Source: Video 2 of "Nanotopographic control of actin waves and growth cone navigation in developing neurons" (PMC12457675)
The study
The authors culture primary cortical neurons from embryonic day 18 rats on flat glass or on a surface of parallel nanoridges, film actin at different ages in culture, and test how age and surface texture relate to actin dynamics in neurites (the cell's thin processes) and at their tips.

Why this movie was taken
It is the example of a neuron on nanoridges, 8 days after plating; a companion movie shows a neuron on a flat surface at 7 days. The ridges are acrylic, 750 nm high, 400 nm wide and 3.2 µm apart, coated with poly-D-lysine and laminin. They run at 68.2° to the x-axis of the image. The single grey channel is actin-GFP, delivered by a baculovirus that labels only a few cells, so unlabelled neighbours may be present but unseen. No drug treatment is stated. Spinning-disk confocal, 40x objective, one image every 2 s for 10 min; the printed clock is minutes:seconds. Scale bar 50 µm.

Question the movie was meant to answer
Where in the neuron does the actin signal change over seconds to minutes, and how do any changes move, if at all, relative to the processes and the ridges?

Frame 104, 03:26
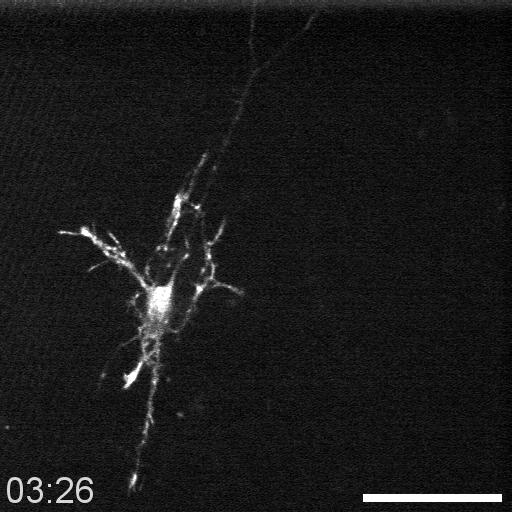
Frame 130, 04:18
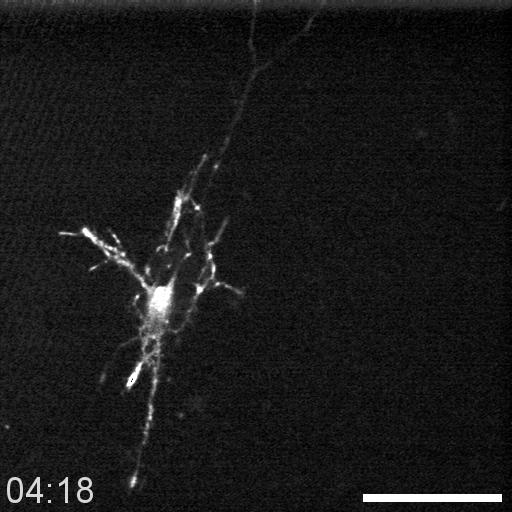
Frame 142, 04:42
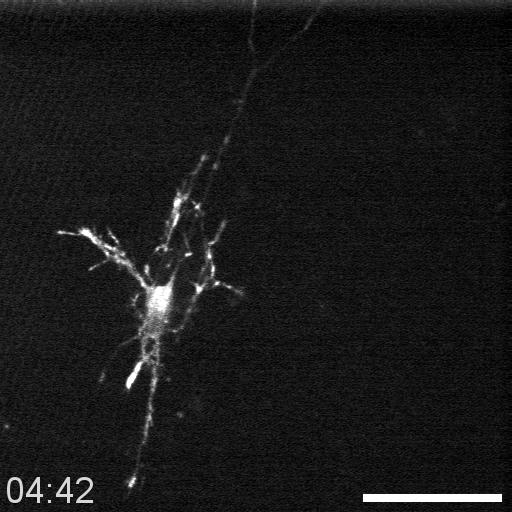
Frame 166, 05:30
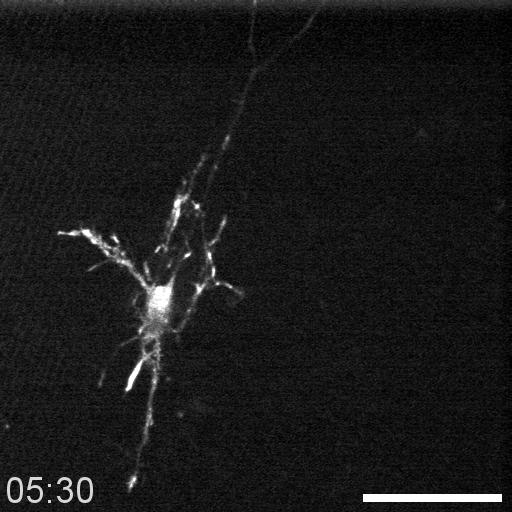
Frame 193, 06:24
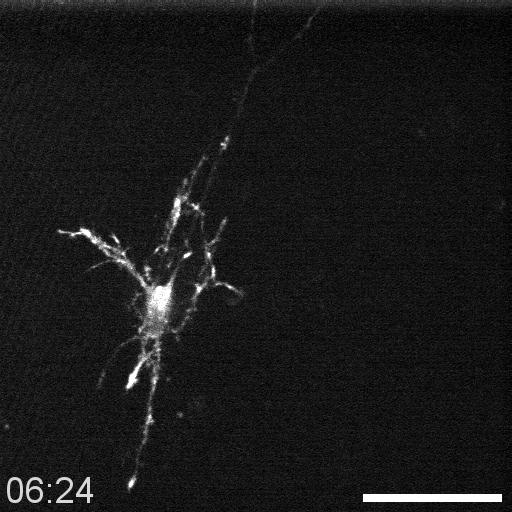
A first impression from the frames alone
Actin flares may light up one after another along the probable axon. Seen: one site flares from about 03:10 to 05:50, and a pair about 10 µm farther out builds from about 05:00 and fades after 07:30. A spot still farther out, beside the shaft where a short side branch stood earlier, looks more compact and distinct from about 08:00 to the end. The notes treat the flares as independent, and the third was not described. The order is outward and each starts as the previous one fades or soon after. Inference: a signal or supply may travel down the shaft unseen and switch on local assembly at fixed hot spots, a stepping pattern different from a sliding wave. Three sites can also fall in order by chance.

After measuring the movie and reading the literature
Axon actin flares: real, but not a sequence
Patches of actin do light up for minutes at fixed places along one neuron's thin process, but the apparent outward march does not hold, because the outermost site had already flared twice before the inner ones began.

What could not be tested comes first: there is one such process in one ridge movie, only actin was imaged, and no F-actin, calcium or cargo marker exists. The cause of the flares is therefore unknown.

The neuron sends a faint thin process upward, probably its axon. The first reader saw three places brighten in outward order and proposed an unseen traveller switching on fixed sites. The brightenings are real at 3 of 3 sites. The inner one is above half-height at 208-340 s. The second, about 10 µm out, follows at 314 s in its outer half and 372 s in its inner half. The tip of a small side branch, about 16 µm farther, rises from about 450 s. Empty spots stay flat. The nearby shaft rises by 1-2 units late on, too little to explain a gain of 25 at the tip.

The outward order does not hold up. The root of that side branch flares three times, twice before the inner site begins. The second site starts while the first is still bright, and it fills from the outside in. No statistic on the process points outward: onset gets earlier with distance, if anything (rho about -0.5 to -0.9 by method, 5 to 10 sites or 7 to 9 events). That negative trend counts against outward travel, and also somewhat against full independence. I do not build an inward claim on it. In the flat movie, 150 pairs lag outward and 146 inward of 808, but a positive control shows that this test would often miss order. Dim moving streaks would also be missed, and one early streak test gave higher scores than its flawed shuffle.

One further event is seen once. The second site pushes out sideways from about 440 s and becomes a curved protrusion at 556-562 s, beside a neighbouring process. The inner flare faded without a visible protrusion and the third site was already a branch, so 1 of 3 sites preceded a new protrusion. This fits published axonal actin patches, only a fraction of which give filopodia, and resembles fly dendrites; the match is inferred.

The source paper reports brief confined events and their recurrence. Its tracks last about 15-37 s and drop slow movers, so these minutes-long flares are not analysed as such, and it reports neither the sequence nor the protrusion in the parts I read. I commit to local patches with an order chosen after the fact, at about 80%. A hidden outward signal remains at about 4%. Nothing here calls for a new principle.

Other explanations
1. Hidden outward signal or cargo (0.04). For: A, B, C-tip onset order. Against: C root fires first, B fills inward, A and B overlap; shaft-gap streak scores have no consistent direction (A-B 6.14 outward, 6.67 inward; B-C 3.94 outward, 3.56 inward). Injected streaks won clearly only at 8 (B-C) and 12 (A-B), so dimmer carriers would be missed, and non-actin carriers are invisible.
2. Inward or distal-first spread of activity, or distal activity dying away (0.07). For: negative rho; outer half of B leads. Against: few sites, C tip is the last to rise, part may be distal dimming (shaft 10.6 to 4.0 early in the film).
3. Discontinuous outward actin wave (0.04). Against: A fades in place, B fills inward.
4. A supplies or competes with B for actin (0.03). For: A falls while B climbs. Against: B's outer half rises while A is high.
5. Focus, drift, bleaching (0.02). For: small distal-shaft changes. Against: size, low drift, flat control spots.
A neighbouring labelled process lies beside B's protrusion and touches or overlaps it near 556-560 s; a contribution to the protrusion's late shape is untested.

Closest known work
Nearest, opened: PMC8899016. Axonal actin patches are transient local accumulations; many form, only a fraction give a filopodium before fading. Same: transient local flares, with 1 of 3 sites followed by a protrusion. Different: mouse sensory axons, mCherry-actin, no test of order. Left as new: only that the example is a rat cortical neuron on nanoridges; no new principle.
PMC6168249 (opened): actin blobs in fly dendrites move about 1 µm/min both ways and stall where branches emerge minutes later. Different: dendrites in vivo, travelling blobs.
PMC5563073 (opened): nascent beta-actin hotspots at branch points of frog retinal axons; a protein-synthesis assay.
PMC5372798 (opened): sliding waves that usually start near the soma, tens of minutes apart.
Not opened: PMC4805541, PMC5741660, PMC13538037 (abstracts).

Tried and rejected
Streak search with shuffled columns: observed beat shuffled (A-B about 6.8-7.0 versus 4.1-4.6; B-C 3.9-4.6 versus 2.3), which on its face favours a moving signal; but shuffling destroys optical blur and high scores occurred in both directions, so I replaced it with the outward-versus-inward test and injected streaks. B-C was slightly higher outward (3.94 versus 3.56), A-B higher inward. First Video1 test (244 events on 11 segments, outward-later 50.1%, earlier 46.9%; triples 1 of 18 versus shuffled 2.3, range 0-6) included a segment of unknown direction and events already on at frame 1; repeated without them, with a positive control. Video1 segment correlations: 1 of 11 positive with p 0.04, unremarkable for 11 tests. Focus as the cause of C tip: rejected on size. Eight literature searches found no ordered stationary flares; the search is limited to titles and abstracts.

